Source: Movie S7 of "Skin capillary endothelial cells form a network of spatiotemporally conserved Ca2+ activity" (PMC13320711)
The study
The authors use two-photon microscopy to film calcium in capillary endothelial cells of palmoplantar (hairless) skin in living, anaesthetised adult mice, return to the same cells later, and test the roles of the gap junction protein Connexin 43 (Cx43) and of calcium channels.

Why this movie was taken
It tests a drug in Cx43cKO mice, which lack Cx43 in endothelial cells. Endothelial cells express the calcium sensor GCaMP6s (green, brighter when calcium rises) and H2B-mCherry, which marks their nuclei (magenta). Top row: DMSO (vehicle); bottom row: nifedipine, a blocker of L-type voltage-gated calcium channels. Both are applied to the skin. Left: before treatment; right: the same region 30 to 60 min after. Each recording has 200 frames, 3.44 s apart (11 min 28 s). Scale bar 20 µm. The timelapses are followed by maximum intensity projections of GCaMP6s over the recording, in a fire colour scale (Lo, dark purple, to Hi, white).

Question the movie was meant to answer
Does endothelial calcium activity in Cx43cKO capillaries differ before and after nifedipine, and how does this compare with DMSO?

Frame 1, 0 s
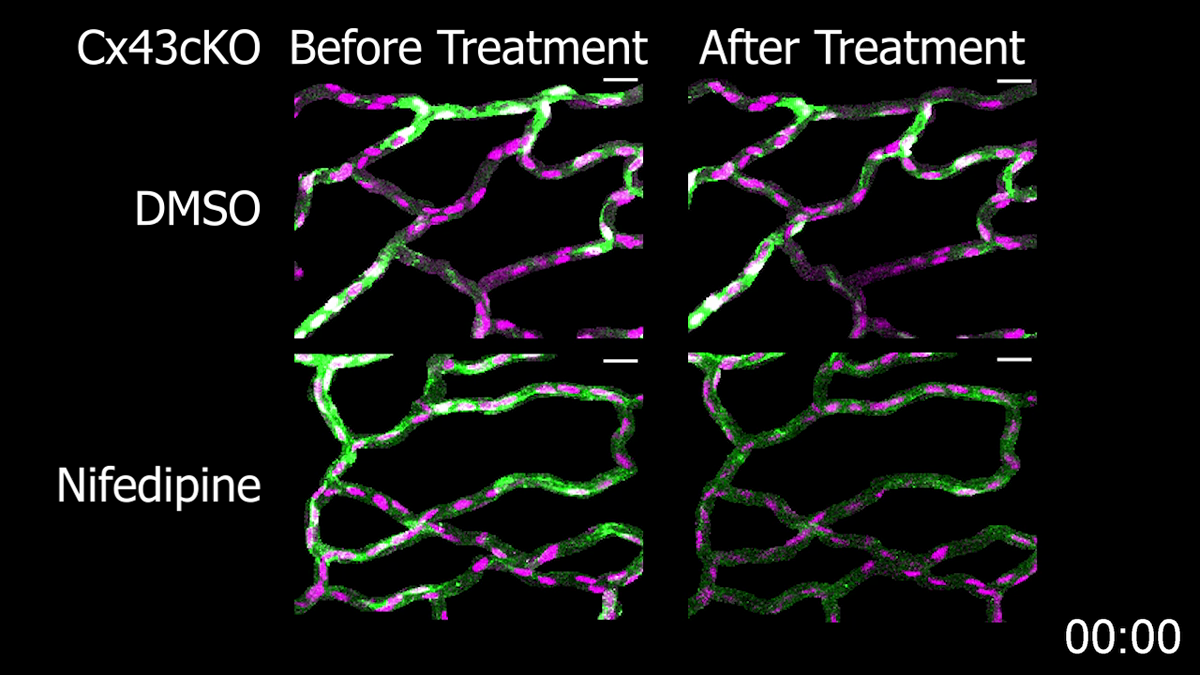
These skin capillaries are tubes one endothelial cell thick, joined at branch points into a network, with H2B-mCherry marking each cell's nucleus and GCaMP6s reporting its calcium. Endothelial calcium generally rises through release from the endoplasmic reticulum and entry across the plasma membrane, and it helps control vessel tone, permeability and junctions. Gap junctions can pass ions and small messengers between neighbours; here the endothelial cells lack Cx43, so one route of coupling is gone, although other connexins may remain. The experiment asks whether the activity in these cells depends on L-type channels, whose role in endothelium is debated. Nifedipine could also act indirectly, through mural cells or upstream arterioles and blood flow.

At the start, calcium is unevenly shared: before DMSO, strongly lit stretches and branch points adjoin segments where little but nuclei shows. After DMSO, many of the same segments are still high, though the upper vessel between two branch points has dimmed. Before nifedipine, calcium is high through much of the network; afterwards the same vessels are mostly low and even, with a few brighter patches. Their nuclei, which should not follow calcium, are also about a quarter to a third fainter, most of all in the left and lower vessels, so a large part of the drop could be optical. One frame cannot separate a lower baseline from fewer or shorter events.

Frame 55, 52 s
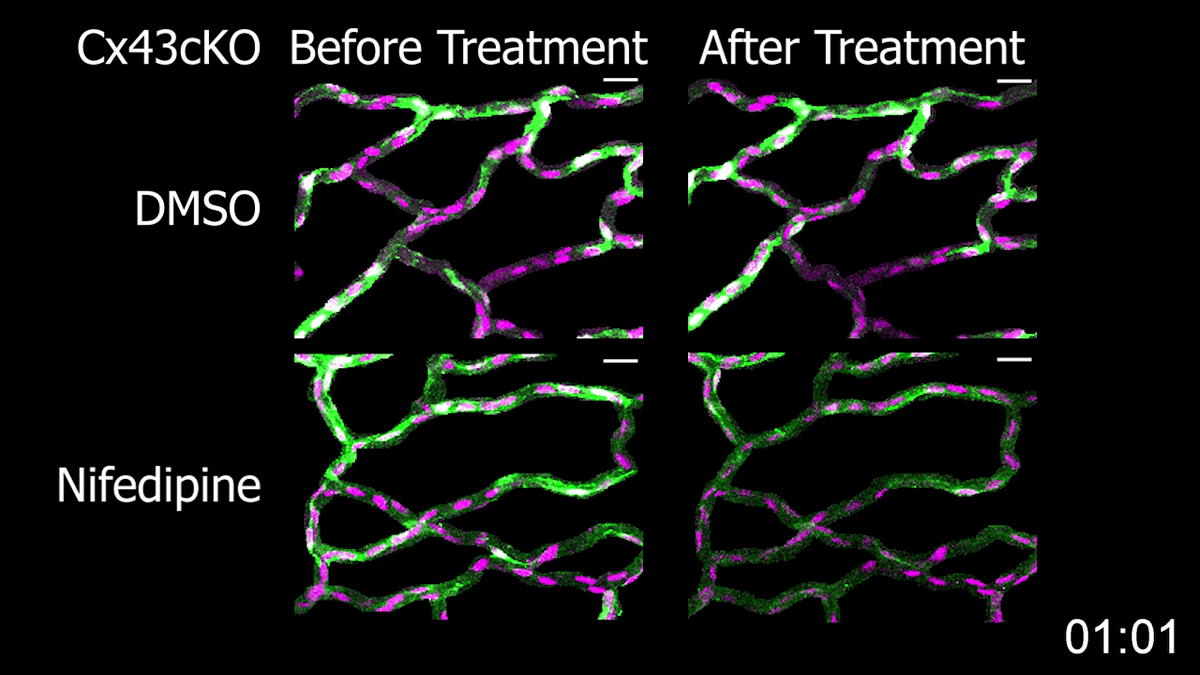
After DMSO, individual endothelial cells keep raising and clearing calcium while many neighbours stay unchanged. By the on-screen clock, a short stretch of the lower connecting capillary brightens at 0:06 to 0:20 and is dim again by 0:30. A cell beside the left branch point then rises, and has partly fallen by 1:01, while the upper-left diagonal segment lights abruptly at about 0:44 and is still strongly raised at 1:01. In the upper vessel, calcium rises first toward the right-hand branch point and fills most of the segment by 1:01, so its dimness at the start was a pause between events rather than a lasting loss. That order could mean spread within a cell or staggered firing of neighbours. Events lasting tens of seconds suggest store release, probably prolonged by calcium entry.

Before both treatments, local rises are superimposed on persistently high stretches, so activity continues without Cx43. After nifedipine, calcium stays low, but small patches still brighten, notably along the upper horizontal vessel. Signalling is therefore weaker here but not abolished. Since nuclei remain fainter too, absolute intensity needs caution.

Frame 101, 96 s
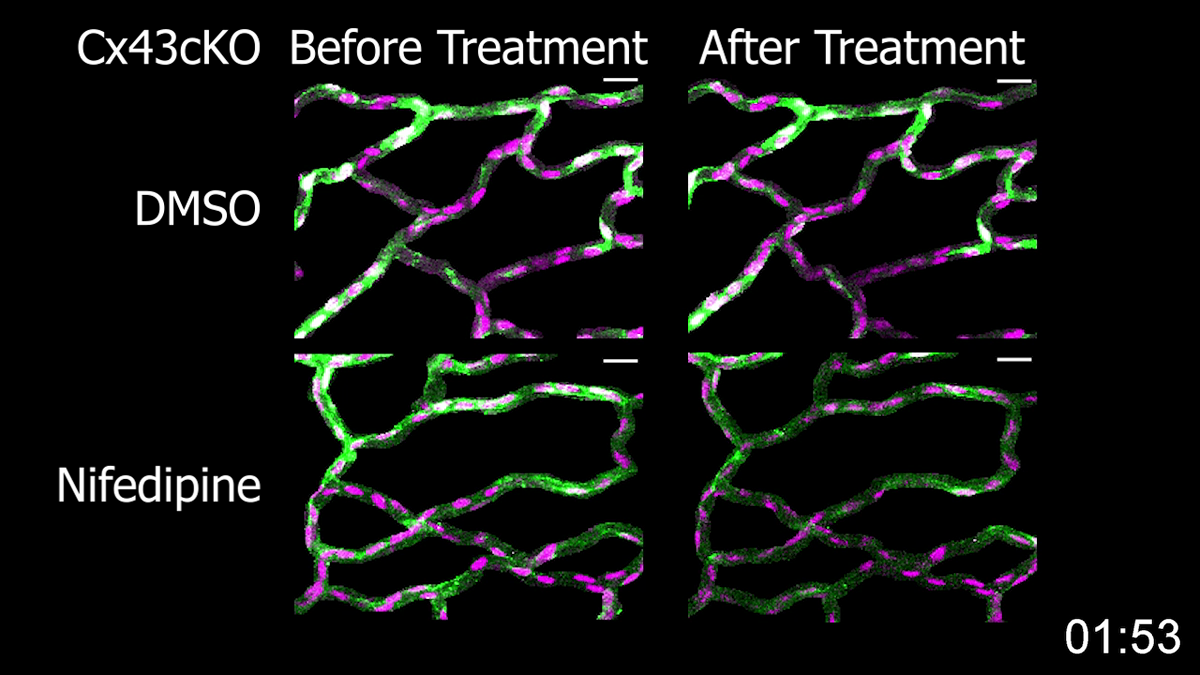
Before nifedipine, endothelial cells show two calcium modes side by side: much of the upper-left and upper horizontal vessels holds calcium high, while cells in the lower vessels fire in brief, separate events. One stretch near the lower-right junction, where the vessel running right from the crossing divides, is high at 1:01, fades by 1:26, rises again at 1:43 and is low by 1:53. Another, in the middle vessel, rises at 1:15 and has largely cleared by 1:26, shorter than the tens of seconds noted earlier. Such repetition fits stores that release calcium, probably through IP3 receptors, then refill. Adjoining stretches mostly stay quiet, so these events remain local.

Both DMSO recordings stay active. Before DMSO, the lower connecting capillary clears, then a small patch returns at 1:53. After DMSO, the left branch point falls further, the upper vessel stays partly high, and the lower connecting capillary starts a small new rise.

After nifedipine, the patch near the right end of the middle vessel persists, and a stretch of the upper horizontal vessel about doubles its signal at 1:34 and is still raised at 1:53. Relative to its own resting level, about 14% of the network rises clearly in this interval, against 20% before the drug. Responding cells are thus fewer, but the difference in dynamics is smaller than the difference in brightness.

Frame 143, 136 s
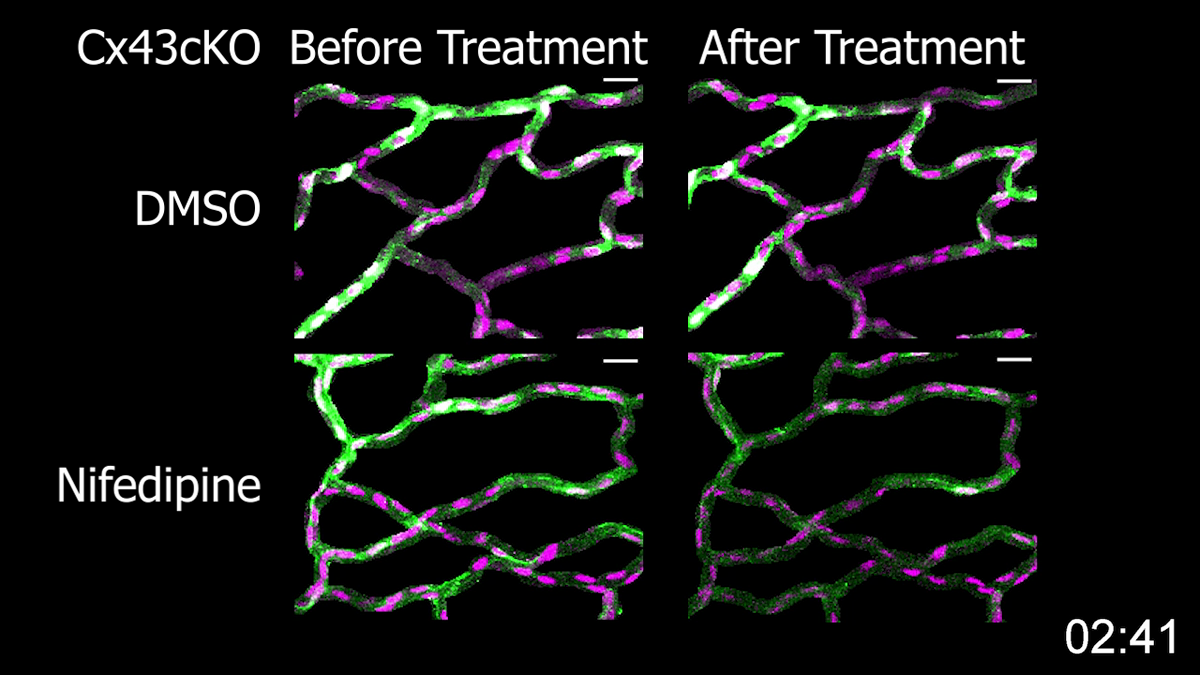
In both DMSO recordings, endothelial cells keep taking turns, so vehicle leaves local calcium cycling intact. After DMSO, the right part of the upper vessel returns to low calcium by 2:41 while the stretch near the left branch point stays raised. The part that rose first thus falls first, which favours cells with separately timed events over one shared signal. Meanwhile the lower-left vessel intensifies from about 2:10, and the small rise in the lower connecting capillary disappears. Before DMSO, that capillary's patch also fades, while cells around the upper-right branch point brighten.

Before nifedipine, the right portion of the upper horizontal vessel drops at about 2:10, so some plateaus are long events that end, probably when entry slows and pumps clear the calcium.

After nifedipine, the upper arm of the right-hand loop fires: it more than doubles its signal at about 2:05 and clears by about 2:35. The right end of the upper horizontal vessel also rises, while the patch near the right end of the middle vessel has lasted the whole interval. Some cells can therefore still start large rises, and at least one can sustain raised calcium, possibly through stores, other entry channels or incomplete block. Most of the network stays low.

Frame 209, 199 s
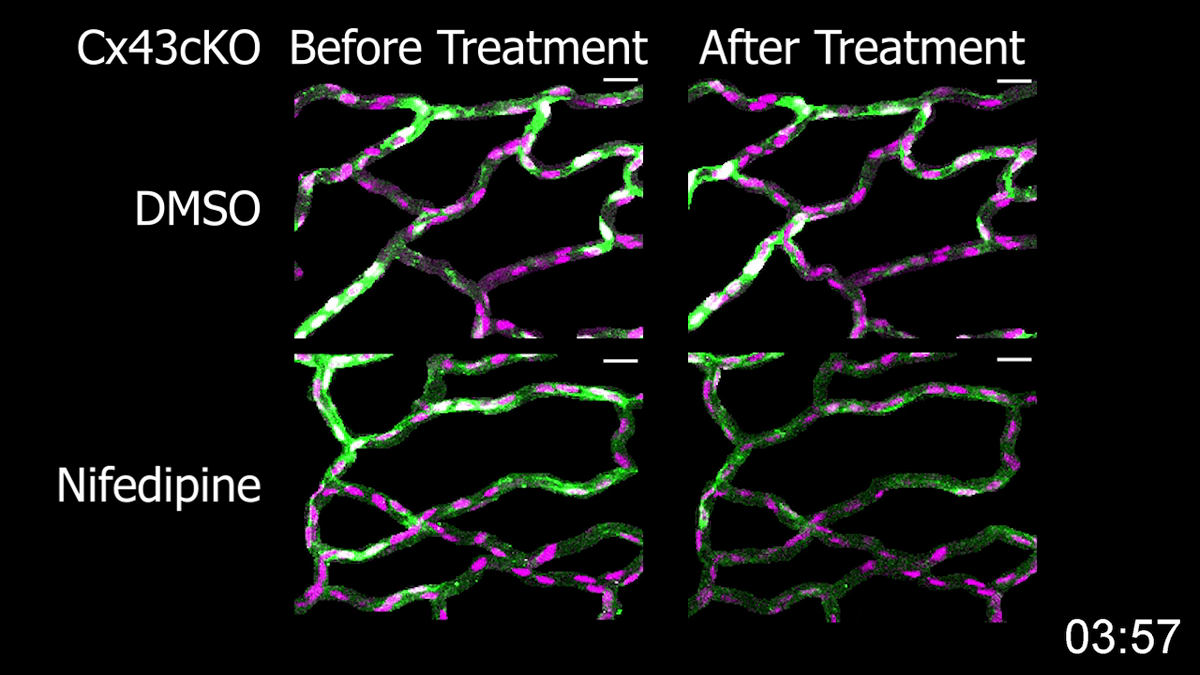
Untreated and vehicle-treated endothelial cells keep firing repeatedly at their own pace, which fits each cell emptying and refilling its own stores. Before DMSO, the lower connecting capillary rises at 2:52 as a strip along one side of the tube, is dim by 3:05 and partly returns at 3:43, suggesting that a single cell, or part of one, acts alone. A short vessel at the right edge rises from 3:05, and its lower part is still high at 3:57, so brief and prolonged events coexist.

After DMSO, high calcium in the lower-left vessel comes to include its upper junction, while the upper vessel's right part rises again. This could be spread or recruitment of separately timed neighbours.

Before nifedipine, the right end of the upper horizontal vessel recovers by 3:43, confirming that its plateaus recur.

After nifedipine, the persistent middle-vessel patch weakens slightly, but other cells fire. A stretch of the upper horizontal vessel left of the loop junction about doubles its signal between 3:00 and 3:20 and falls by 3:29. A cell in the left-hand vessel then rises repeatedly from about 3:29 to well over twice its resting level. Residual activity therefore isn't confined to one cell, and some calcium signalling evidently survives the drug.

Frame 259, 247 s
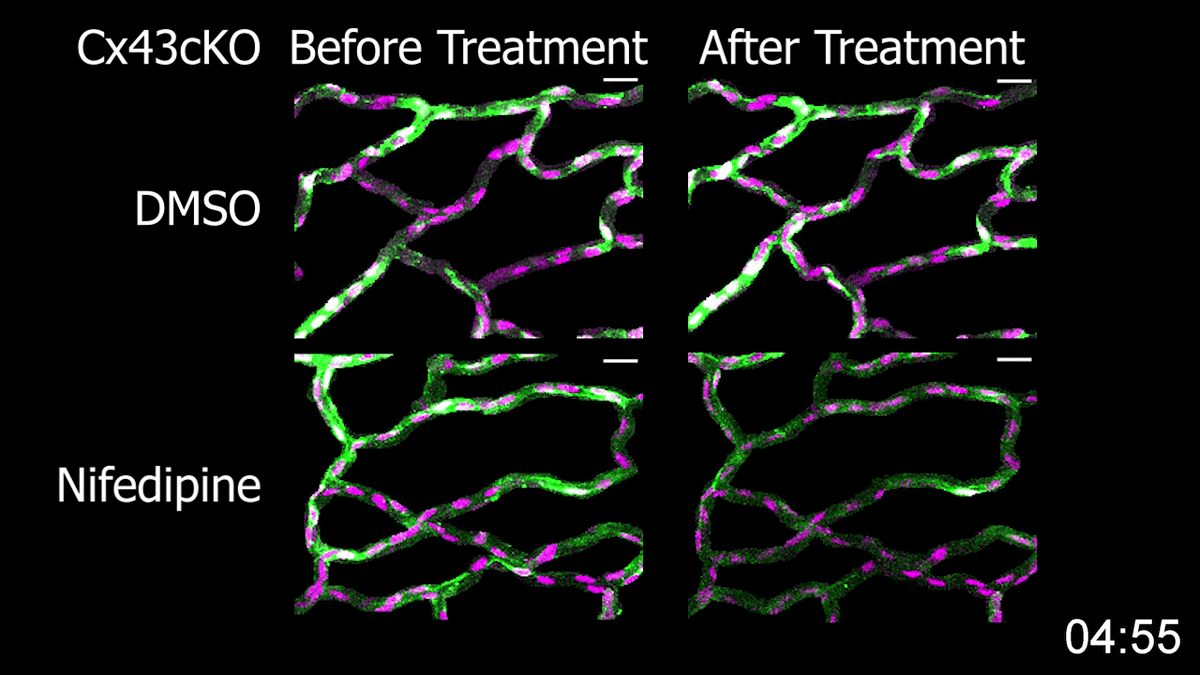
After DMSO, one endothelial cell, or part of one, fires repeatedly. A narrow strip in the lower connecting capillary rises at 4:14 to 4:21, only weakly at about 4:38, and strongly again from 4:52, falling back between. The three rises are roughly 20 s apart but unequal, which fits irregular IP3-receptor release followed by pumping and store refilling better than a steady clock. Its neighbours keep other timing: cells at the lower-right branch point rise by 4:07 and stay high, and the upper-left diagonal segment rises from 4:28. The cells thus act separately within one network, with vehicle present and Cx43 absent.

Before nifedipine, the long plateaus persist while a stretch near the lower-right junction rises by 4:55.

After nifedipine, the left-hand rises subside, but the patch at the right end of the middle vessel strengthens and lengthens from about 4:15. The upper arm of the right-hand loop also fires again, at about 4:35 to 4:55. Both sites can therefore renew their calcium rises, probably through stores or channels other than L-type.

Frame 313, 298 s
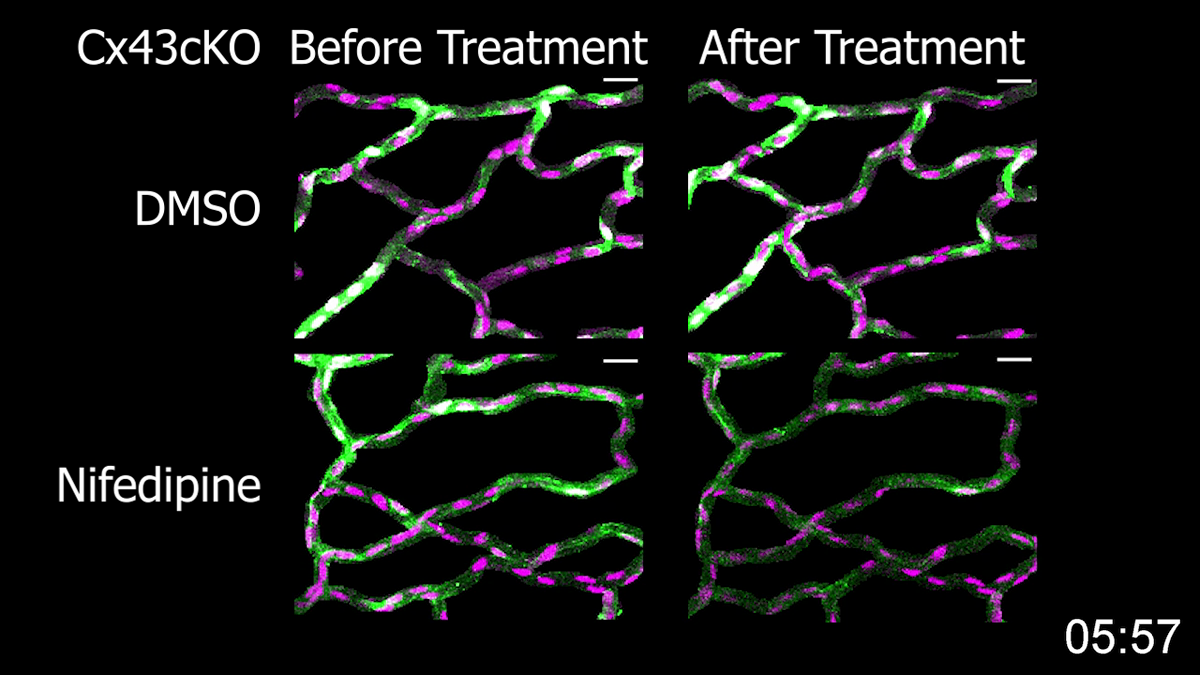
Endothelial cells in the untreated Cx43cKO network keep trading places between raised and resting calcium, so overall activity holds while its location shifts. Before nifedipine, the strip near the lower-right junction clears by 5:06, as the upper arm of the right-hand loop rises. A bottom-vessel patch peaks around 5:23 and falls by 5:37, and the stretch left of the lower crossing also declines. The right part of the upper horizontal vessel loses its plateau again, while its left part stays high: a second long event ending locally, probably as calcium entry falls behind pumping.

Before DMSO, the lower connecting capillary clears by 5:16, fires briefly at 5:23 and regains a strip by 5:57, while the upper vessel dims beside a brighter upper-right branch point. After DMSO, long plateaus persist in the lower-left vessel.

After nifedipine, the middle-vessel patch shrinks, but several other cells fire. The left-hand vessel rises to over twice its resting level from about 5:00 to 5:50, a patch beside the loop junction in the upper horizontal vessel rises at 5:02 to 5:16, and the right end of the loop's lower arm fires at about 5:25 to 5:45. Residual calcium rises thus start and stop at separate sites, probably in different cells.

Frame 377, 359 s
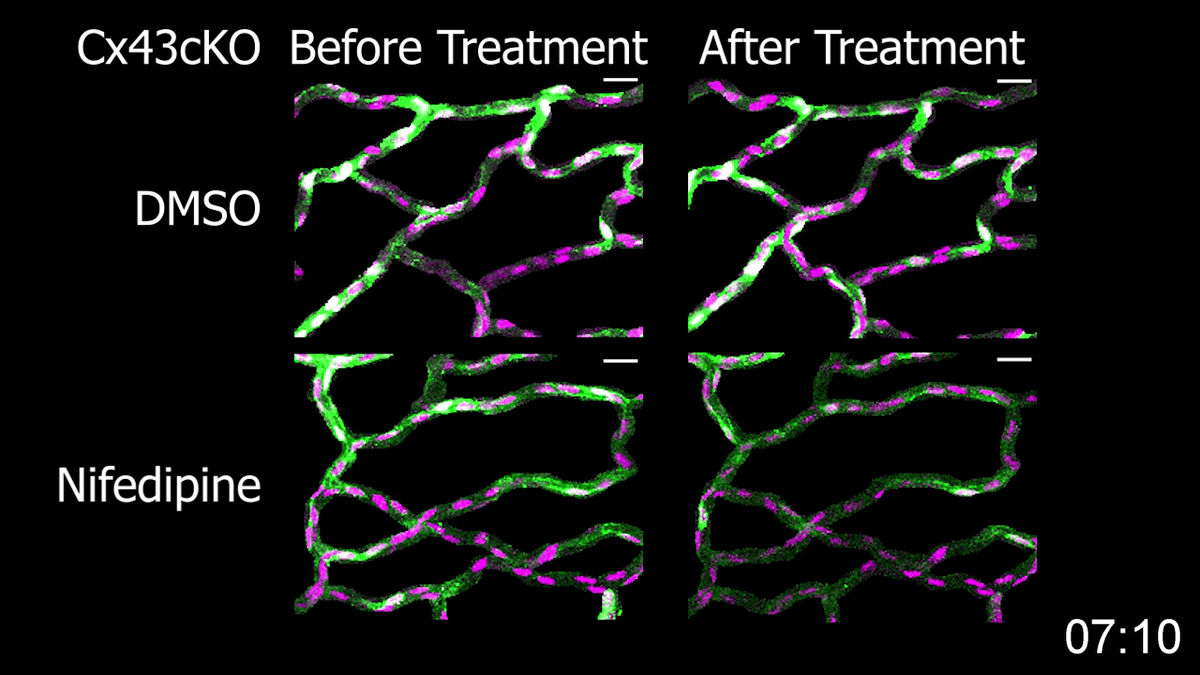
After nifedipine, residual endothelial calcium signalling is at its most widespread so far. A patch beside the loop junction in the upper horizontal vessel rises from about 6:00 and is still raised at 7:10, so a cell can sustain calcium for more than a minute despite the drug. The upper arm of the right-hand loop fires from about 6:50, the left-hand vessel rises about threefold around 7:00 to 7:10, and the lower end of the upper-left vessel brightens at 7:10, while the middle-vessel patch strengthens modestly. Their separate sites and different timing suggest independent cells, probably using store release or non-L-type entry, while most of the network stays low.

Before nifedipine, the right end of the upper horizontal vessel regains its plateau by 7:10, so losing it was again reversible. A short branch at the lower right rises at about 6:45 and is strongly lit at 7:10.

Before DMSO, the lower connecting capillary loses its strip by 6:14 and stays low, so its cycling is irregular or pauses. After DMSO, its counterpart and the vessel below rise strongly from about 6:50, while one stretch of the lower-left plateau dips at 6:50 and is back by 7:03. Vehicle-treated cells therefore can still start large events.

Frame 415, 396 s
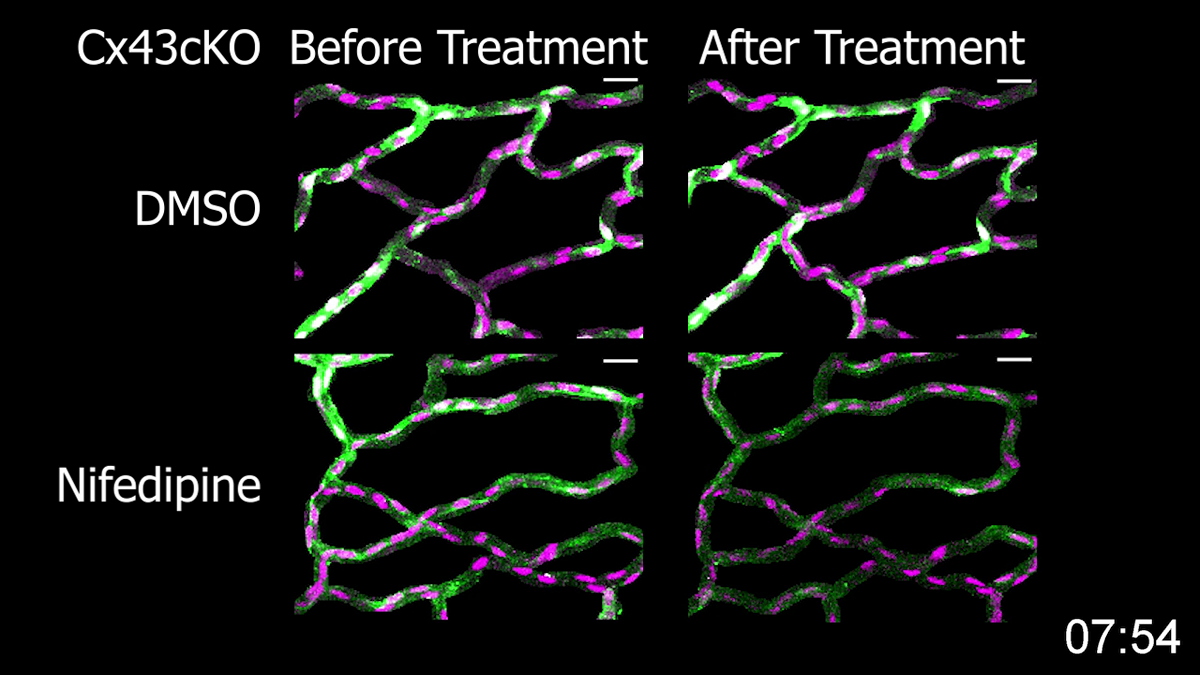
After nifedipine, the residual endothelial calcium rises prove reversible. The rises in the left-hand vessel and the upper arm of the right-hand loop subside by 7:54, and the persistent middle-vessel patch shrinks. The patch beside the loop junction in the upper horizontal vessel, raised since about 6:00, peaks once more around 7:34 and has cleared by 7:54. That cell held calcium up, with fluctuations, for over a minute and a half without visibly recruiting neighbours, so release from stores probably needed support from some non-L-type or unblocked entry.

Vehicle-treated cells stay far more active. After DMSO, a stretch of the lower connecting capillary is low at 7:34 and 7:37, high at 7:47 and falling at 7:54, so its repetitive firing continues. The lower-left plateau persists. Before DMSO, the lower connecting capillary fires again from about 7:17, ending its pause, the strip near the central branch point clears, and a cell below the upper-right branch point peaks around 7:37, then fades by 7:47.

Before nifedipine, the short lower-right branch and loop arm decline while the upper plateaus persist.

